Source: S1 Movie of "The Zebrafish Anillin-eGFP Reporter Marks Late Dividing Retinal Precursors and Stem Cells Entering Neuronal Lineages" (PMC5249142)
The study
The authors assess whether a transgenic zebrafish line, anillin:anillin-eGFP, can be used to follow cycling cells in the living retina. The line carries full-length Anillin, an F-actin-binding protein, fused to eGFP and driven by anillin's own regulatory sequences. Where Anillin sits in a cell is known to depend on cell cycle phase.

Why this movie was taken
It is part of the basic description of the reporter in the early retinal neuroepithelium, at 28 hours post fertilization. Cells from anillin:anillin-eGFP donors injected with H2B-RFP mRNA were transplanted into non-transgenic hosts, so only scattered cells are labelled. Green is Anillin-eGFP; magenta is H2B-RFP, which marks nuclei. Single panel, time-lapse confocal, lateral view; each frame is a projection of a z-stack (1 µm sections). The white arrowhead marks a cell labelled G1 in the first frame; the yellow arrowhead marks a second nucleus, which the authors assign to G2. No clock is printed; the methods give intervals of at most 5 min. Scale bar 14 µm.

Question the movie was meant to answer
Where is Anillin-eGFP within retinal progenitor cells over time, and how do their nuclei behave?

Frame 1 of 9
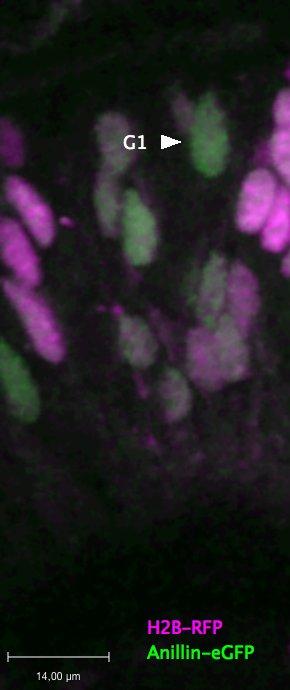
The retinal neuroepithelium at 28 hpf is a pseudostratified sheet of cycling progenitors, each normally spanning from the apical to the basal surface. Their nuclei lie at different depths and undergo interkinetic migration: from other work, they wander slowly and largely passively through G1 and S, then move rapidly to the apical side in G2, where the cell rounds up and divides. Anillin is known to be held in the nucleus during interphase, away from cortical actin and myosin. When the nuclear envelope breaks down it reaches the cortex, then concentrates in the cytokinetic ring and midbody. The movie therefore tests whether Anillin-eGFP can report both nuclear position and cycle phase.

Here the donor cells all appear to be in interphase. Their nuclei are smooth ovals, many elongated along what is probably the apicobasal axis, and none shows condensed chromosomes, a rounded cortex or a ring. The nucleus the authors assign to G1 is filled with Anillin-eGFP, with almost none detectable in its cytoplasm or cortex. Neighbours vary widely, some dominated by H2B-RFP. Cycle-dependent Anillin levels could contribute, but unequal mRNA inheritance and dilution also alter the H2B signal, so this ratio alone cannot stage a cell.

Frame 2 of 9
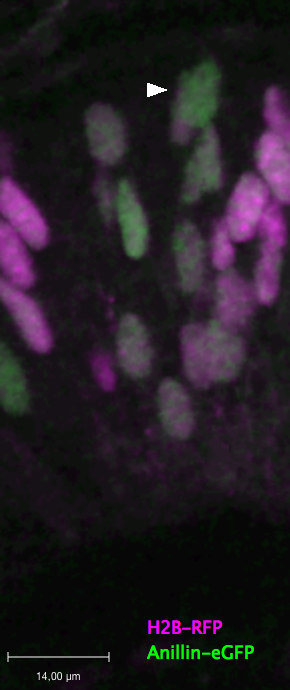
The progenitor nuclei are changing depth within the sheet while their cells stay in interphase. The nucleus assigned to G1 has moved about 5 µm toward the outer side of the epithelium, probably the apical side if the dark region opposite is the lens. Flanking nuclei shifted only about 1 µm, and some deeper ones moved slightly the other way, so tissue drift cannot explain most of it. Direction alone doesn't show G2 entry: in other work, G1 and S nuclei make undirected excursions as crowded neighbours push them, and a single step cannot separate that from active transport.

Anillin-eGFP still fills this nucleus, with no cortical or ring signal, as expected while the nuclear envelope is intact. Another Anillin-positive nucleus now lies just beneath it, and narrow, strongly H2B-RFP-labelled nuclei lie among their neighbours, consistent with nuclei squeezing past one another. With no mitotic figures visible, the new arrivals are more likely repositioned nuclei than daughters, though individual identities are uncertain across this gap.

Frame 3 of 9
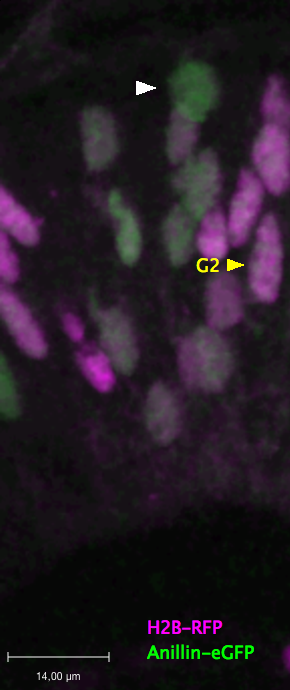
The progenitors remain in interphase and keep shuffling in depth, but the nucleus first marked as G1 has nearly stopped. It sits about where it was, near the probable apical side, and has changed from an elongated oval to a nearly round profile. Anillin-eGFP still fills it, with no cortical shell or ring and no condensed H2B-RFP, so this is not yet mitosis. The nucleus may be relaxing as crowding eases or simply be turned in projection; preparation for division is possible, but shape alone cannot show it.

The nucleus now assigned to G2 is still elongated and lies over 20 µm deeper, with strong H2B-RFP and less obvious Anillin. Its position fits G2 before rapid apical migration, which hasn't visibly begun.

Two Anillin-positive nuclei elsewhere have drawn-out outer ends, probably deformed by neighbours. Beside one, a bright H2B-RFP body and a smaller piece have become conspicuous; this could be a squeezed nucleus, overlapping nuclei or a dying cell.

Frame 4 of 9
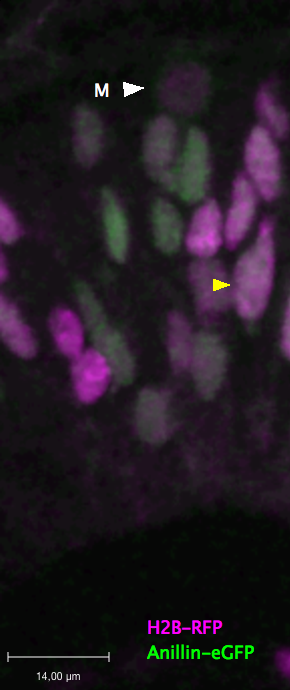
The progenitor first marked G1 has probably entered mitosis at the outer edge of the epithelium, releasing Anillin from its nucleus. Nuclear Anillin-eGFP has dropped several-fold while H2B-RFP has hardly changed, and a faint Anillin haze now extends about 2 µm beyond the 7 µm H2B-RFP body. This fits nuclear envelope breakdown spreading Anillin through a rounded cell roughly 11 µm across. Its outer position strengthens the case that this side is apical. Neither a cortical rim nor condensed chromosomes is resolved, so the exact stage rests partly on the authors' label. The G1 label is hard to reconcile with this: retinal progenitors here cycle in about 4–11 h (PMC2791877), while most neighbours have shifted only a few micrometres since the first frame. The nucleus was more likely in late G2, its apical shift being the end of premitotic migration.

The nucleus assigned to G2 has moved about 2 µm deeper, with a narrow apical tip and broad basal end, so rapid apical migration hasn't begun; neighbours may be squeezing it, or nuclei may overlap.

The bright H2B-RFP body and its smaller companion are now two larger, smooth nuclei. They are probably coming into the imaged volume, which makes a dying cell less likely.

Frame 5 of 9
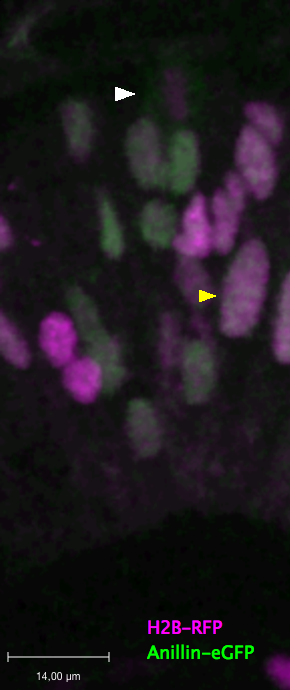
The apical progenitor has condensed and aligned its chromosomes. Its H2B-RFP has gone from a diffuse round body to a narrow bar about 3 µm wide and 7 µm long, most likely a metaphase plate seen edge-on. This greatly strengthens the mitotic call that I previously based partly on the label. Anillin-eGFP forms only a faint haze around the bar, consistent with release into the cytoplasm and cortex after envelope breakdown; no ring is visible, as expected before anaphase. The plate stands roughly perpendicular to the apical surface, so if the spindle keeps this orientation, the daughters should separate side by side within the epithelium.

The nucleus assigned to G2 has lost its narrow apical tip and become a large, smooth oval, probably as local squeezing eased or an overlapping nucleus moved away. It still contains Anillin and lies about 1–2 µm deeper, similar to the small shifts of some nearby deep nuclei, so directed apical migration has yet to show.

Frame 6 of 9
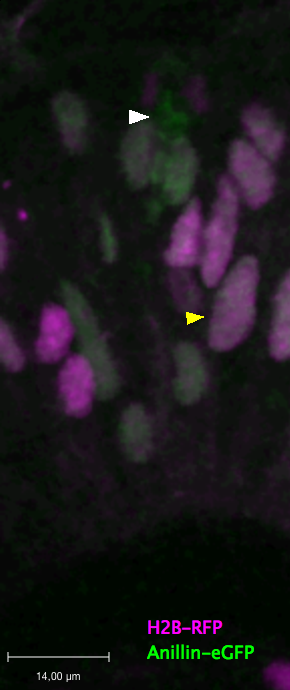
The apical progenitor has separated its chromosomes and is assembling its division machinery, placing it in late anaphase or telophase. The metaphase bar has been replaced by two small H2B-RFP masses about 6–7 µm apart, side by side along the apical surface, as the plate's orientation predicted. Anillin-eGFP, only a haze at metaphase, is now concentrated between and basal to them, with a fainter cap left at the apical end of the cell. Anillin is known to link actin, myosin and septins in the contractile ring, so this is probably the forming furrow, although the projection doesn't resolve a ring. Its basal bias fits the basal-to-apical ingression seen in other neuroepithelia. Fainter patches extend deeper, perhaps along the cell's basal process.

The round Anillin-positive nucleus beneath the apical group is gone: its Anillin and H2B-RFP have both fallen to near background. Envelope breakdown would have left bright, condensed chromatin, so it has more likely slipped out of the imaged volume or behind a neighbour.

The nucleus assigned to G2 remains intact and elongated. It has moved about 2 µm deeper, alongside a neighbour shifting similarly, so passive displacement remains likely.

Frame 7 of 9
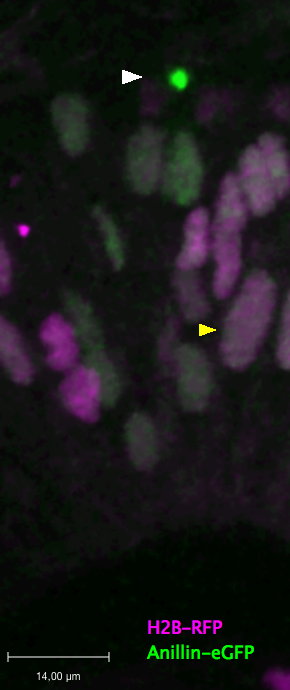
The apical progenitor has nearly finished dividing: its contractile ring has closed down to an apical remnant. Anillin-eGFP, spread between and basal to the chromosome masses one frame ago, is now one intense spot about 2–3 µm across, roughly 3 µm apical to the daughters' H2B-RFP. This apical endpoint supports basal-to-apical furrowing. The spot is probably the fully constricted ring or early midbody, where Anillin is known to anchor septins and membrane. Squeezing the ring into so small a volume would explain the brightness. The deeper patches have gone, probably as Anillin joined the ring. Abscission cannot be judged here.

The daughters' faint H2B-RFP masses now lie about 8 µm apart and slightly deeper, with softer outlines suggesting decondensation. A second, fainter H2B-RFP lobe has appeared against the outer flank of one daughter; it may be part of that daughter or another nucleus arriving at the apical side. Neither daughter yet shows clear nuclear Anillin, so re-import is not evident.

The nucleus assigned to G2 remains intact and has shifted about 2 µm deeper, somewhat more than many neighbours, still without apical migration.

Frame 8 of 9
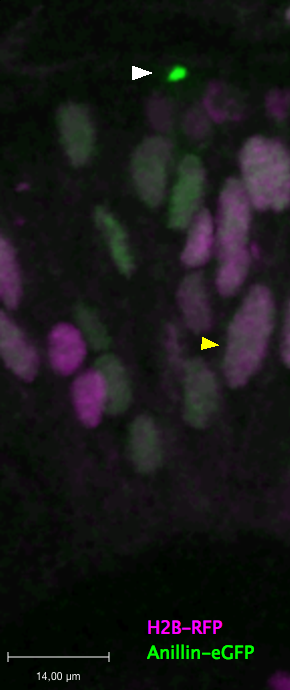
The dividing progenitor is leaving mitosis: its daughters are rebuilding interphase nuclei and carrying them away from the apical surface, while the division remnant stays behind. The two faint H2B-RFP masses have become larger, rounded and diffuse, as expected when chromatin decondenses. They lie about 2 µm deeper and about 5 µm apart, down from 8 µm, and flank the remnant.

Beside one daughter, where a faint lobe lay before, H2B-RFP now forms a brighter, open ring about 6 µm across with almost no Anillin-eGFP inside. This is probably a second progenitor in prometaphase, its condensed chromosomes arranged around the early spindle. It partly overlaps that daughter, so the pairing is probable rather than certain.

Anillin-eGFP persists as a compact apical spot, now flattened along the surface and slightly farther outward. Because it and the nuclei moved in opposite directions, drift cannot explain their separation. It is most likely a midbody holding Anillin at the daughters' apical contact. Nuclear Anillin is still not clearly regained.

The Anillin-rich nucleus just beneath moved about 3 µm basally, possibly displaced by the daughters. The G2-assigned nucleus also sank about 2 µm, still without apical migration.

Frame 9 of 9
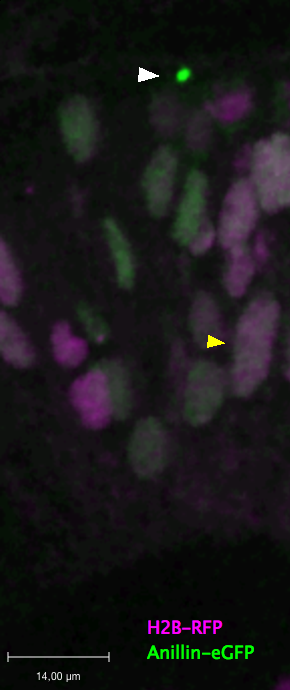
The daughters are settling back into interphase while their apical midbody outlasts the division. Their H2B-RFP bodies are paler and larger, so chromatin is still decondensing. Faint Anillin-eGFP overlies them but is almost as strong between them, so most may still be cytoplasmic and nuclear re-import is not shown. One daughter has sunk about 1 µm further while the other has hardly moved. Anillin-eGFP has compacted from a flattened spot to a round one about 2 µm across that stays apical. In human cells Anillin leaves the midbody before abscission (PMC9656288), so its persistence suggests that the daughters remain joined there, though abscission itself cannot be judged.

The neighbouring H2B-RFP ring is now a dense oblique mass, distinct from both daughters, which strengthens their pairing. A faint Anillin haze surrounds the mass and is weaker over it. This progenitor has probably passed from a prometaphase chromosome ring to a metaphase plate, so a second division is under way at the apical side.

The two Anillin-rich nuclei below moved 1.5–2 µm basally. The G2-assigned nucleus sank about 1 µm, so the sampled frames never capture its apical migration.

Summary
The retinal progenitors form a crowded sheet in which nuclei shift depth during interphase and divide apically. The movie prints no clock, so I give frame numbers; the stated interval is at most 5 min.

In frames 1–3 the nucleus first marked G1 moved about 5 µm apically, then rounded, with Anillin-eGFP confined to it. In frame 4 nuclear Anillin fell several-fold and spread as a haze beyond the H2B-RFP, consistent with envelope breakdown releasing it through the cell. H2B-RFP formed a probable metaphase plate in frame 5 and two chromosome masses in frame 6, when Anillin concentrated between and basal to them. Anillin is known to link actin, myosin and septins in the contractile ring. By frame 7 it had collapsed into one apical spot, probably the closed ring or midbody, which persisted through frame 9 while the daughters decondensed and moved slightly basally. Beside them a second progenitor probably went from a prometaphase ring (frame 8) to a metaphase plate (frame 9).

The G2-assigned nucleus stayed intact and lay about 12 µm deeper by frame 9 than in frame 3; a deep neighbour moved about 5 µm the same way, so part of this may be shared tissue movement.

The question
The movie answers this partly. It clearly shows Anillin-eGFP in interphase nuclei (frames 1–3), its dispersal in mitosis (frames 4–5), and its concentration in the division zone and then an apical spot (frames 6–9). A cortical shell and an open ring are not resolved, and nuclear re-import is not shown: in frame 9 faint Anillin is almost as strong between the daughters as over them.

Nuclei shifted in both directions during interphase, and the one followed division was apical, with daughters leaving the surface afterwards. The apical step in frames 1–2 was probably the end of premitotic G2 migration; its start was not captured. The G2-assigned nucleus moved basally from frame 3 to frame 9, so nothing here confirms its label, and nuclear Anillin alone does not separate G1 from G2.

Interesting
1. The furrow probably closes from basal to apical, leaving a midbody at the daughters' apical contact (frames 6–9). This could preserve apical junctions during division. I am fairly confident of the spot's position, less so of the ring's path. Faster imaging with membrane and ZO-1 markers would test both.

2. The nucleus marked G1 was already rich in Anillin and entered mitosis by frame 4. These progenitors cycle in about 4–11 h, and rapid apical movement precedes division by minutes (PMC2791877). Neighbours show no sign of an hours-long gap, so it was more likely in late G2. My confidence is moderate to high, limited by the missing clock. A PCNA reporter with continuous tracking from the previous division would decide.

3. Two basal, H2B-RFP-rich nuclei with little Anillin came into view in frames 2–4. One was notched in frame 7, smooth in frame 8 and notched again in frame 9. This reversibility favours squeezing over fragmentation, but early death or sister cells leaving the cycle remain possible. My confidence is low. Backward tracking, an atoh7 reporter and annexin V would distinguish these.

